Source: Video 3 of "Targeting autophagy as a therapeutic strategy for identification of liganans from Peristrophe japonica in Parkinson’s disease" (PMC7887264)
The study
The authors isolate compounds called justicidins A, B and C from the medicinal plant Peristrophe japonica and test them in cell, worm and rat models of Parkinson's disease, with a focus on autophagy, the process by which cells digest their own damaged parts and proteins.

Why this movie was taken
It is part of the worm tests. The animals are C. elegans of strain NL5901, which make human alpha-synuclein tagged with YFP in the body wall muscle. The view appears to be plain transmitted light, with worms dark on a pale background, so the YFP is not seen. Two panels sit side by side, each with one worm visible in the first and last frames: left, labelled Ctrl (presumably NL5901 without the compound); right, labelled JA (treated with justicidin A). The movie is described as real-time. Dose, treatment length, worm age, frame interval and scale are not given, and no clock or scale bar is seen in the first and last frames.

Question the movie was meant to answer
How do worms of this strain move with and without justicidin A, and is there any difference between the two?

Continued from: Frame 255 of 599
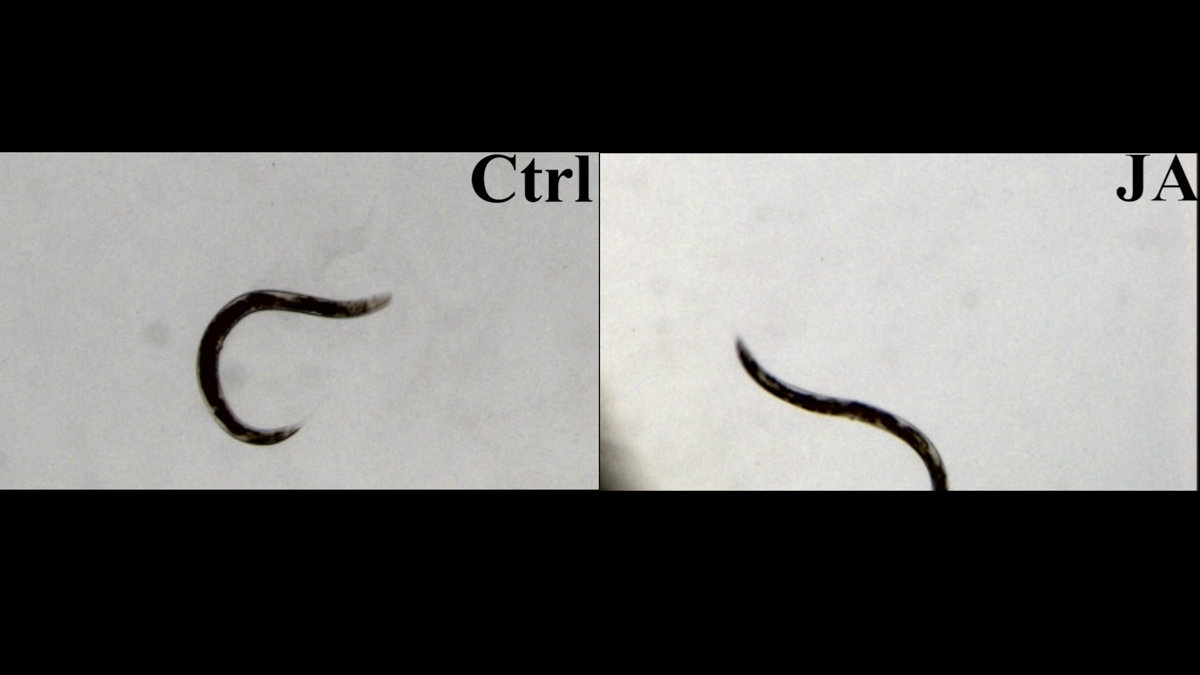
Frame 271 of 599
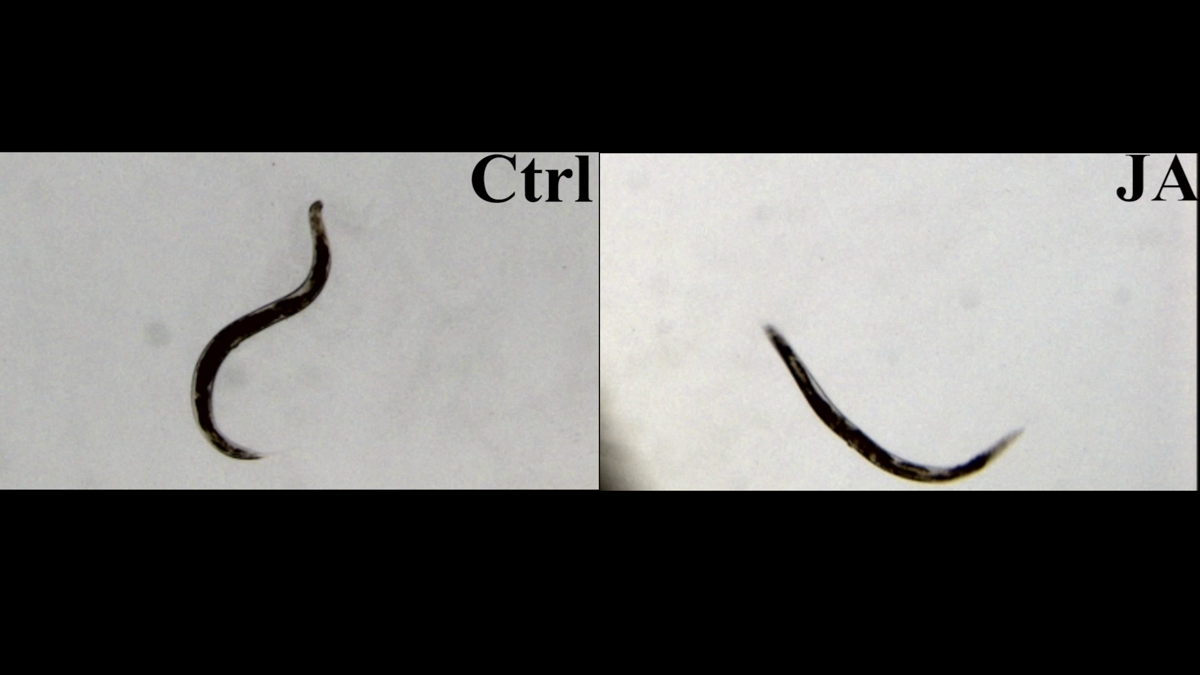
The control worm is passing its new head bend down the body, so its motor circuit can both start a reversal and relay it, which settles what the last note left open. Its head keeps swinging across, the opposite bend deepens behind it and spreads through the front part of the body, and the older C retreats toward the tail. This supports forward propagation, though the tail muscle keeps its original bend. Slow drive or weak muscle now fits better than a loss of coupling. The tighter S, with two bends held at once, resembles a crawling gait, so a difference in gait or surrounding fluid could also contribute.

Over the same interval, the JA worm carries its arch to the tail, flattens, and bends the other way into a broad U. Its midbody bump goes from the inside to the outside of the curve, so muscle on that side has probably relaxed as the other side shortened. Its pale end swings back into view, so its earlier exit was at least partly sideways swing and is weak evidence of thrust.

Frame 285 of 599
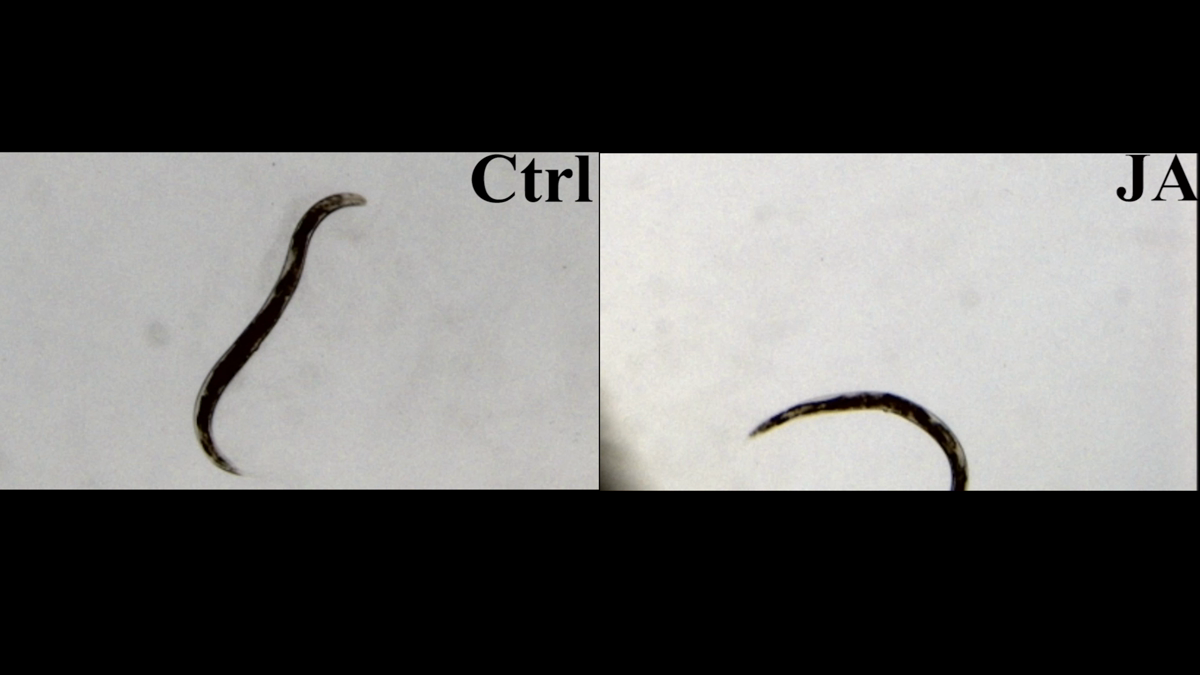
The control worm's head circuit starts another reversal before the earlier wave has left the body. Its pale head swings back across and curls toward the original side, while the bend behind it reaches midbody and the old C shrinks into the tail. Three alternating bends now coexist, which confirms head-to-tail relay and strengthens the resemblance to a crawling gait. However, the midbody bend is shallow. Muscle there may be weakly driven or weak itself, or the two overlapping bends may partly cancel. The tail does not follow the head, so the body is mostly straightening, with no clear thrust.

The JA worm completes a half-stroke, turning its broad U into an arch in about ten frames. Its probable head swings across first and leaves the field, the switch passes through midbody, and the tail follows last. The midbody bump moves from outside to inside the curve, so muscle on its side is shortening again. This matches the earlier swimming rhythm of roughly 22 frames.

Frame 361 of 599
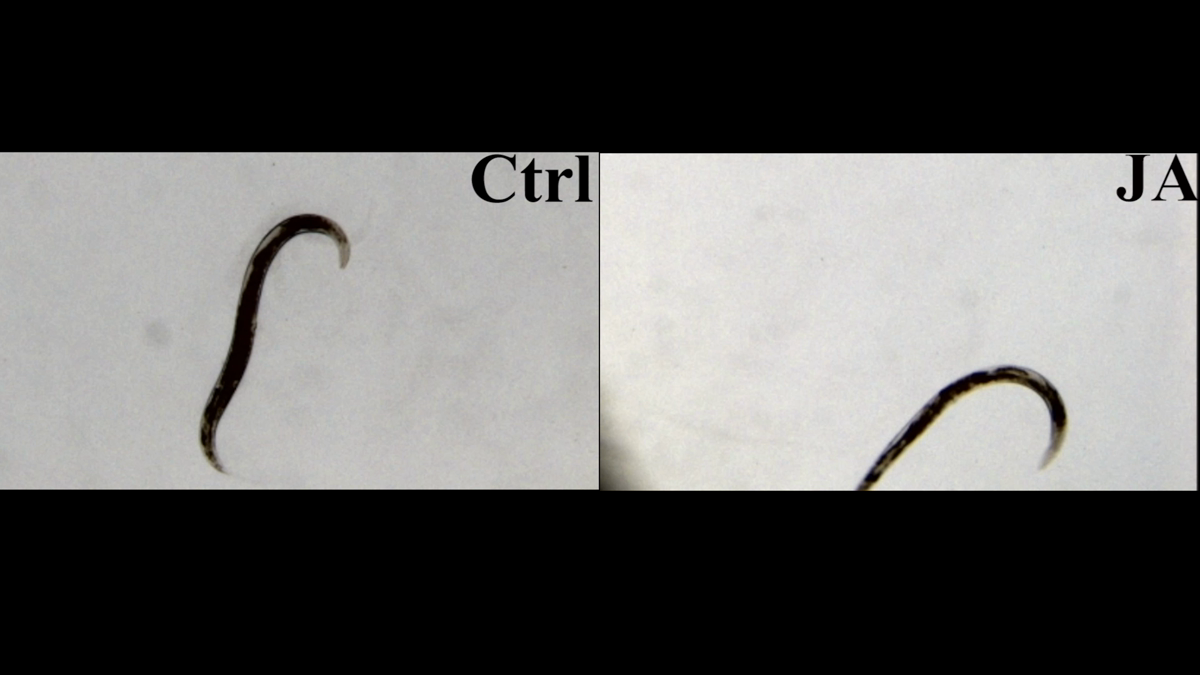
The control worm's head circuit completes a full cycle, but the wave it sends back fades before the tail reverses. The head uncurls, hooks deeply to the other side, then returns to its original side after about 63 frames and goes on into a tight hook. The bend behind it moves from the front to midbody and flattens as it nears the rear, while the tail keeps its bend throughout. Head muscle can clearly shorten strongly, so uniform muscle weakness explains this less well than slow drive with poor relay or weaker muscle toward the rear. Contact with the surface could also damp the wave.

The JA worm returns to similar postures about every 25 frames, so it makes roughly three strokes in this interval, more than twice the control's rate. Each new bend starts at the pale head and moves tailward. At matching phases both ends lie slightly farther headward, firmer evidence of forward thrust than the earlier field exits. This remains one animal per condition, and repeated frames limit exact rates.

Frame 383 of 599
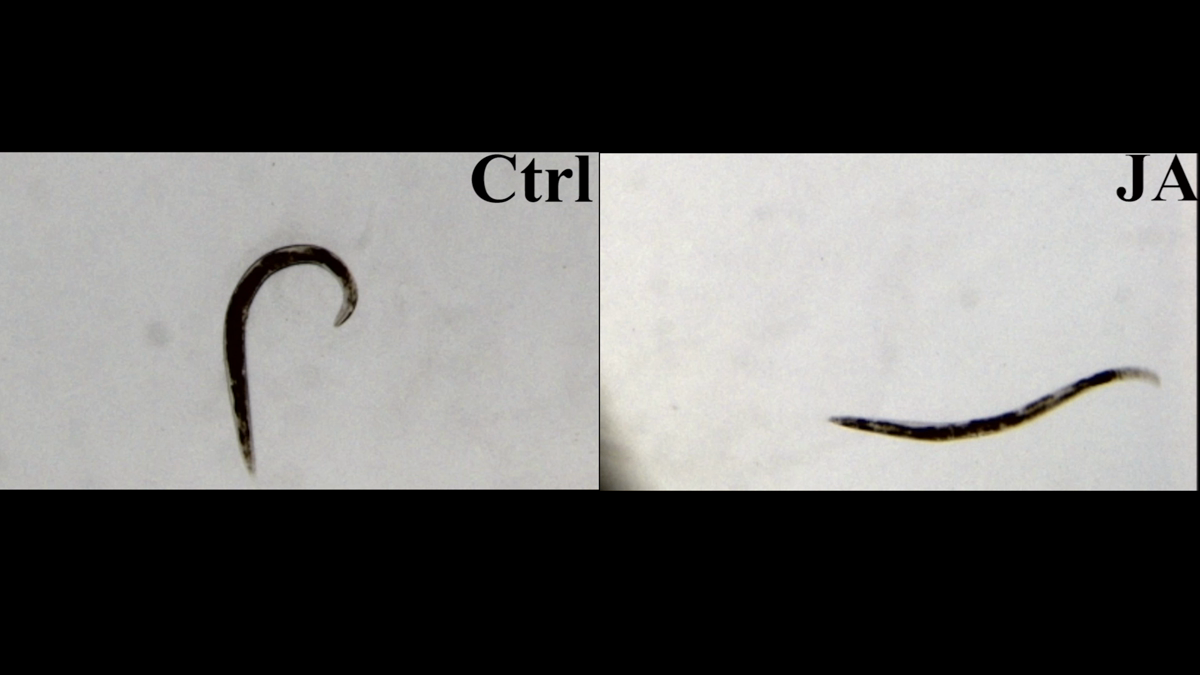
The control worm's slow wave finally reaches its tail, so motor drive or passive bending does extend to the rear. The old tail bend, which I had described as persisting, unwinds first. The front hook then broadens toward midbody, while the head stays curled to the same side and tightens further, leaving a cane-shaped posture. The tail only straightens and forms no clear opposite bend. Relay to the rear is therefore slow and weak rather than blocked; weaker rear muscle or drag on the tail could look the same.

The JA worm deepens its arch and seems to pause briefly, then reverses quickly. The pale head swings outward, an opposite bend forms behind it, and the old arch moves into the tail and fades, leaving a shallow U in about eleven frames. The head tip is already curling back, probably starting the next stroke. This interval spans little more than half a stroke, slower than the earlier rhythm of roughly 25 frames, so pauses, or repeated frames, make its rate irregular.

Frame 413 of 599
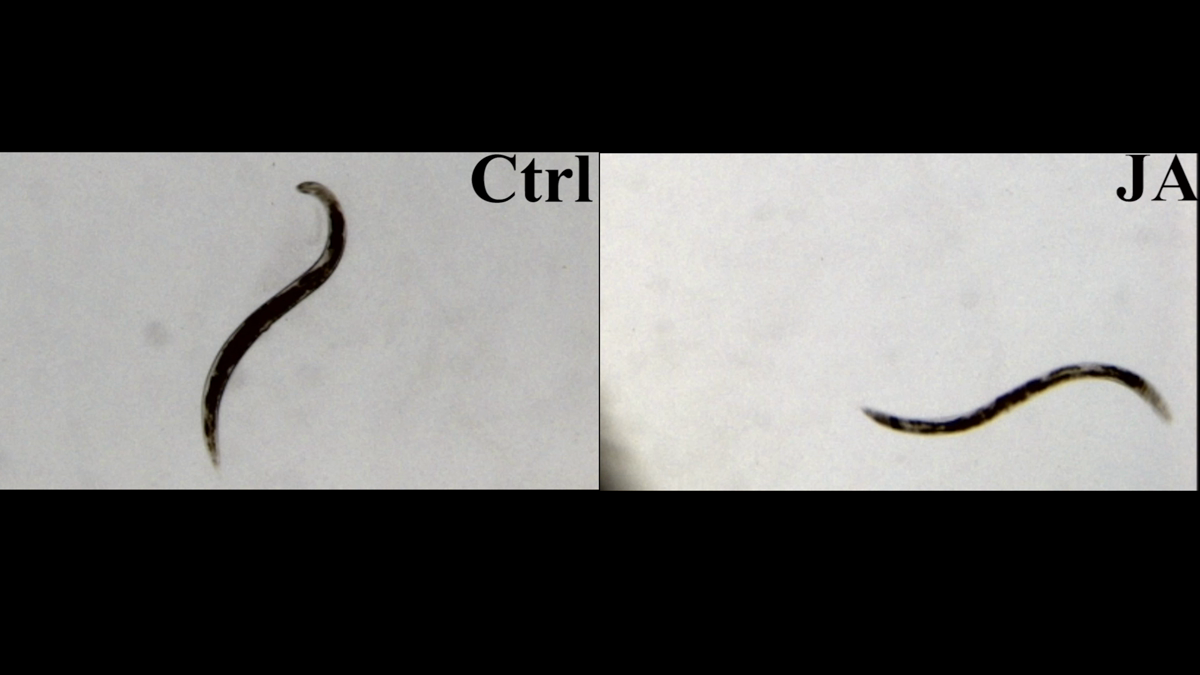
The control worm now draws its rear into the bend that its front hook held earlier, so the slow relay continues past the point where the tail had merely straightened. Its pale head uncurls, swings across and hooks to the opposite side, while the older bend moves back from the front and flattens, leaving an S. The head had stayed on its previous side for about 60 frames, about as long as its whole earlier cycle, so its rhythm is slowing. Once it starts to open it crosses within about ten frames. The bend is deepest at the head and shallow at the rear, which still favours slow drive with weaker rear relay or muscle, or extra drag there, over a complete block.

The JA worm makes one full stroke in about 25 frames, so its earlier pause did not reset its rhythm. The head curls, the body deepens into an arch, then the head flips outward and the reversal runs tailward. When the shallow S returns, both ends lie farther headward, supporting real forward thrust. Its next head curl develops more slowly, though repeated images could contribute.

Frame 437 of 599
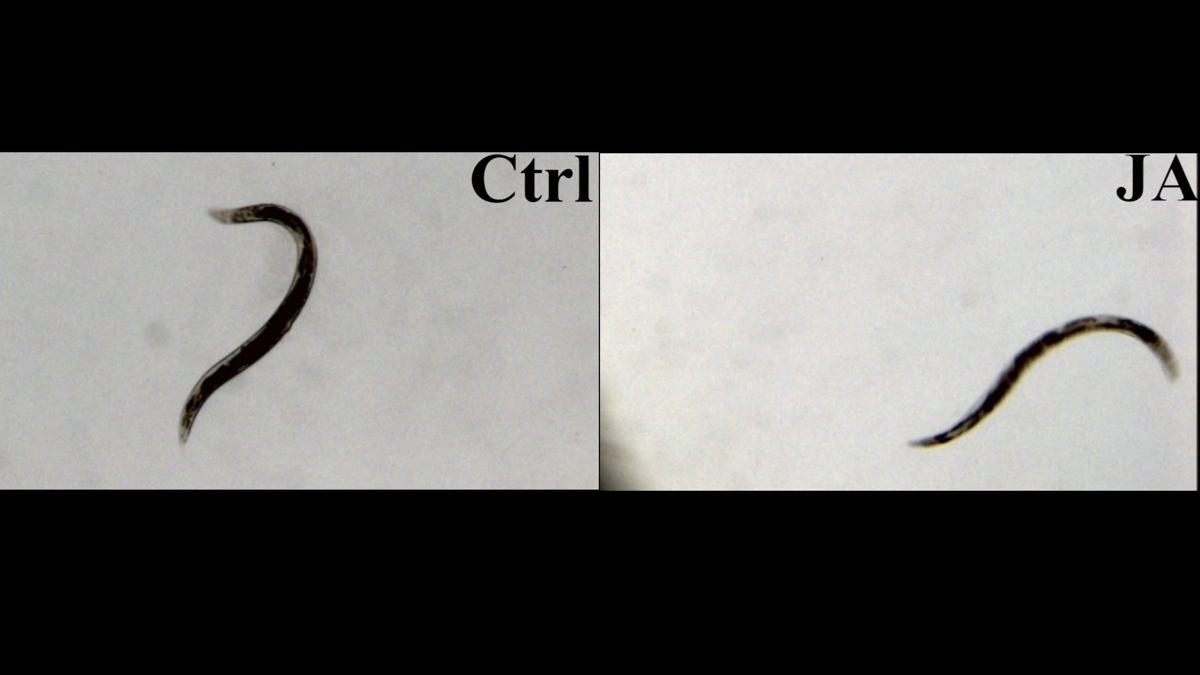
The control worm relays its bends all the way to the tail, but slowly. Over these 24 frames its front hook deepens and broadens toward midbody, while the older opposite bend moves back and tightens just ahead of the tail tip. The rear muscle is therefore forming a real bend rather than only straightening as before, so weak rear relay looks less complete than I suggested. The posture nearly stalls partway through, then the head tip begins to open without yet crossing sides. Prolonged contraction on one side fits slow switching by the head circuit, though sluggish muscle could also delay it.

The JA worm takes slightly less than this interval for a full stroke: its arch deepens, the head flips outward, the arch drains into the tail, a shallow U forms, and the head curls into a new arch. The two half-strokes are unequal, deep on the arch side and shallow on the other, perhaps a turning bias. Since the end phases do not quite match, thrust cannot be judged here.

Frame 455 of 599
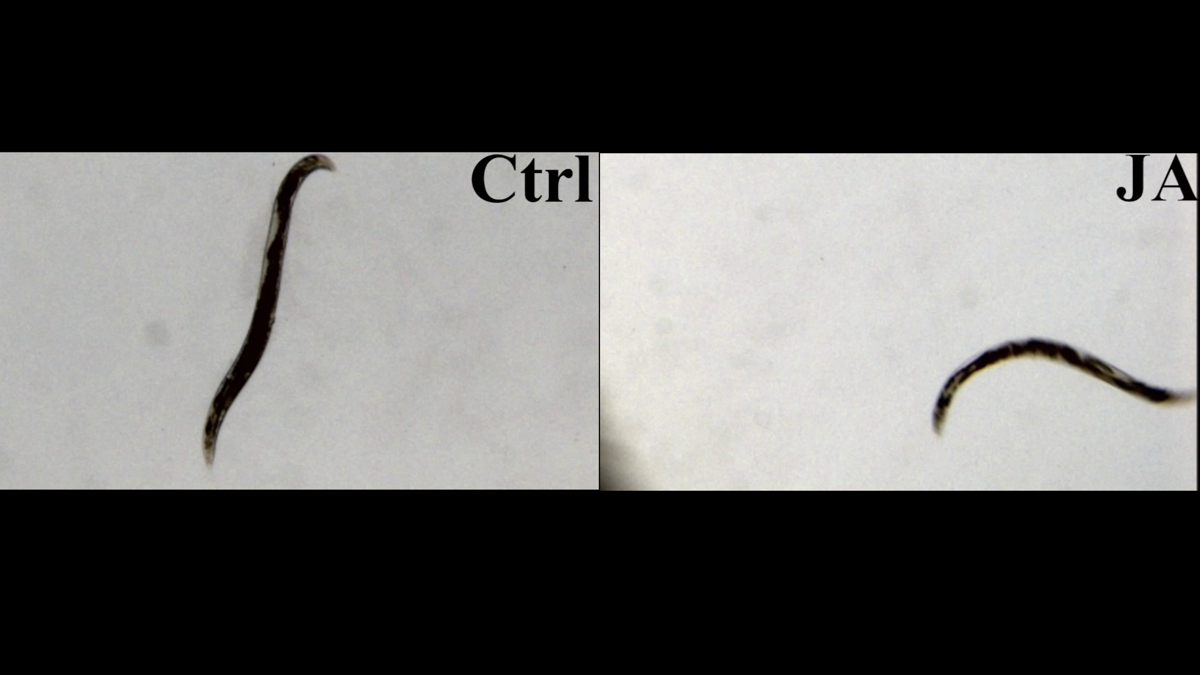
The control worm's head circuit finally switches sides, and the head uncurls far faster than it curled. Within about six to ten frames the pale head swings out of a hook that took some 40 frames to build, briefly crossing the field edge, and by the end it curls the opposite way. This weakens sluggish head muscle, which I had offered as a reason for its long hold, and favours delayed switching. However, healthy crawling worms also straighten faster than they bend (PMC8560089), and recoil of the bent body may help, so the fast swing alone is not abnormal. The new bend stays in the head for now, while the older front bend flattens as it reaches midbody and the rear keeps only a shallow curve. Drive or muscle force still seems to fade toward the rear.

The JA worm's contraction spreads tailward until the body forms a deep arch, which it holds briefly. The head then flips outward and the arch shifts rearward and opens, little more than half a stroke. Each head makes one switch here, too few to compare rates; whole-body bending is the clearer difference.

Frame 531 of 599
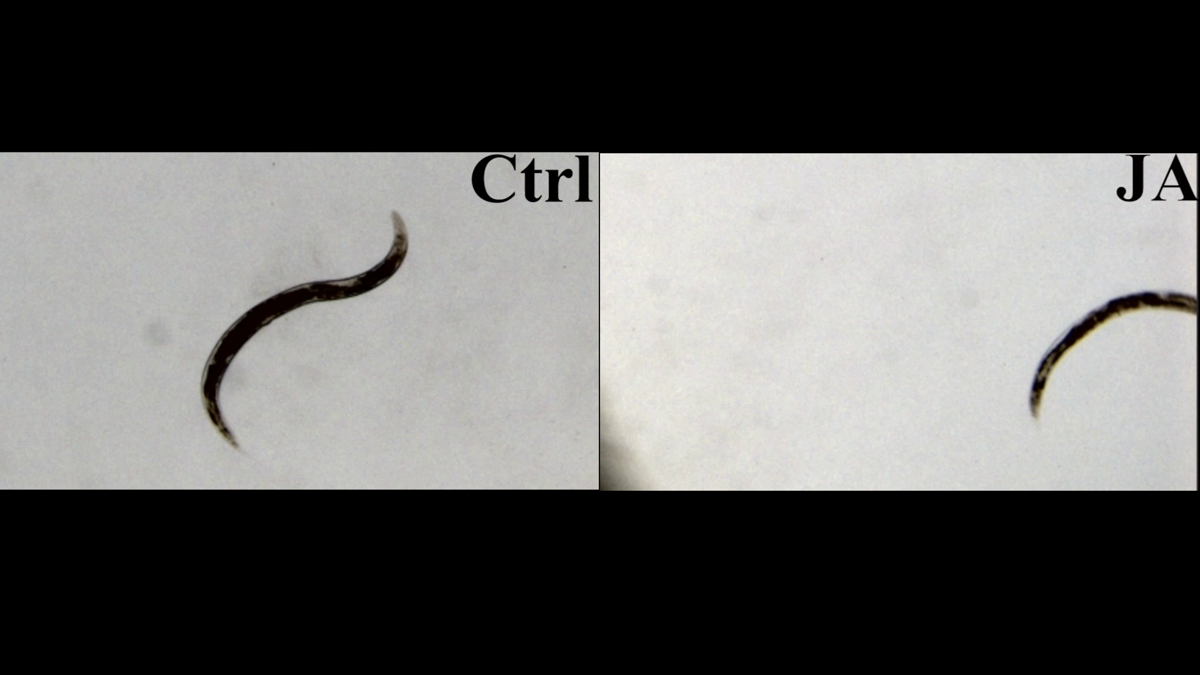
The control worm's muscles shorten on one side along nearly the whole body, so its motor drive and force do reach the rear. The front hook deepens, opens partly, tightens again without crossing sides, then broadens until even the tail joins a single C. Fading toward the rear therefore isn't constant, and this C, like the one before its earlier coil, lies on the side of the midbody bump. It also resembles a slow swimming bend, weakening the crawling-gait idea. Only then does the head swing across and start an opposite bend, leaving an S with the old C still in the tail. The head held one side for roughly 70 frames, yet crossed in about ten, which still favours delayed switching, though slow muscle relaxation could contribute.

The JA worm makes about three strokes in this interval, with arches roughly 20 to 37 frames apart and a shallow U between them, so its timing is uneven but still far quicker than the control's. Its tail lies farther headward at matching phases, supporting forward thrust, whereas the control makes no clear progress. From about frame 485 its head is often outside the field.

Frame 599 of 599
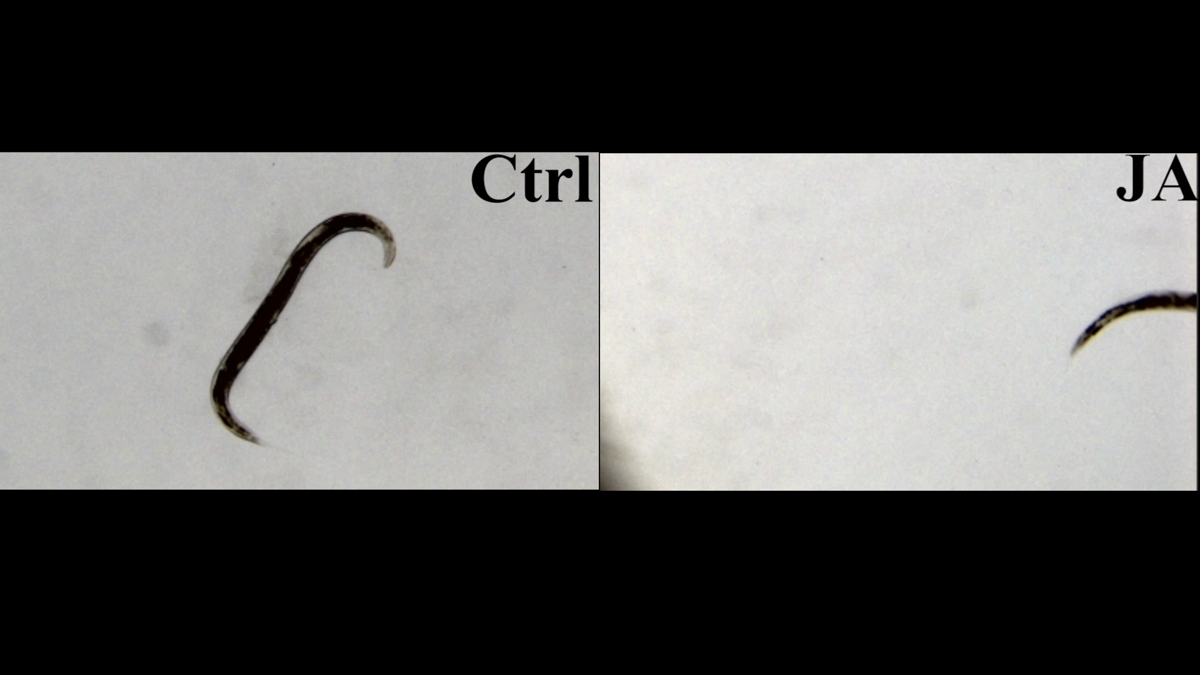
The control worm's head circuit completes one more reversal, but the resulting bend has not turned the tail when the movie ends. The pale head hooks to the new side and tightens, then opens quickly, swings across and curls back to its original side. The bend behind it flattens as it moves past midbody, while the tail keeps its older bend, on the side of the midbody bump, and even tightens it. The tail bent strongly the other way during the earlier backward run, so simple weakness of that rear muscle is unlikely. Weak rear relay during forward movement, or extra drag, fits better.

The JA worm keeps alternating arches with a shallow U or nearly flat posture, roughly two strokes of about 30 frames in this interval. Its tail again lies somewhat farther headward at similar phases, consistent with forward thrust, although its head is now out of view.

Overall, the treated worm bends about three times as often and relays its bends more completely. That fits better motor function with justicidin A, but one animal per panel cannot establish a drug effect, and nothing here shows autophagy or alpha-synuclein clearance.

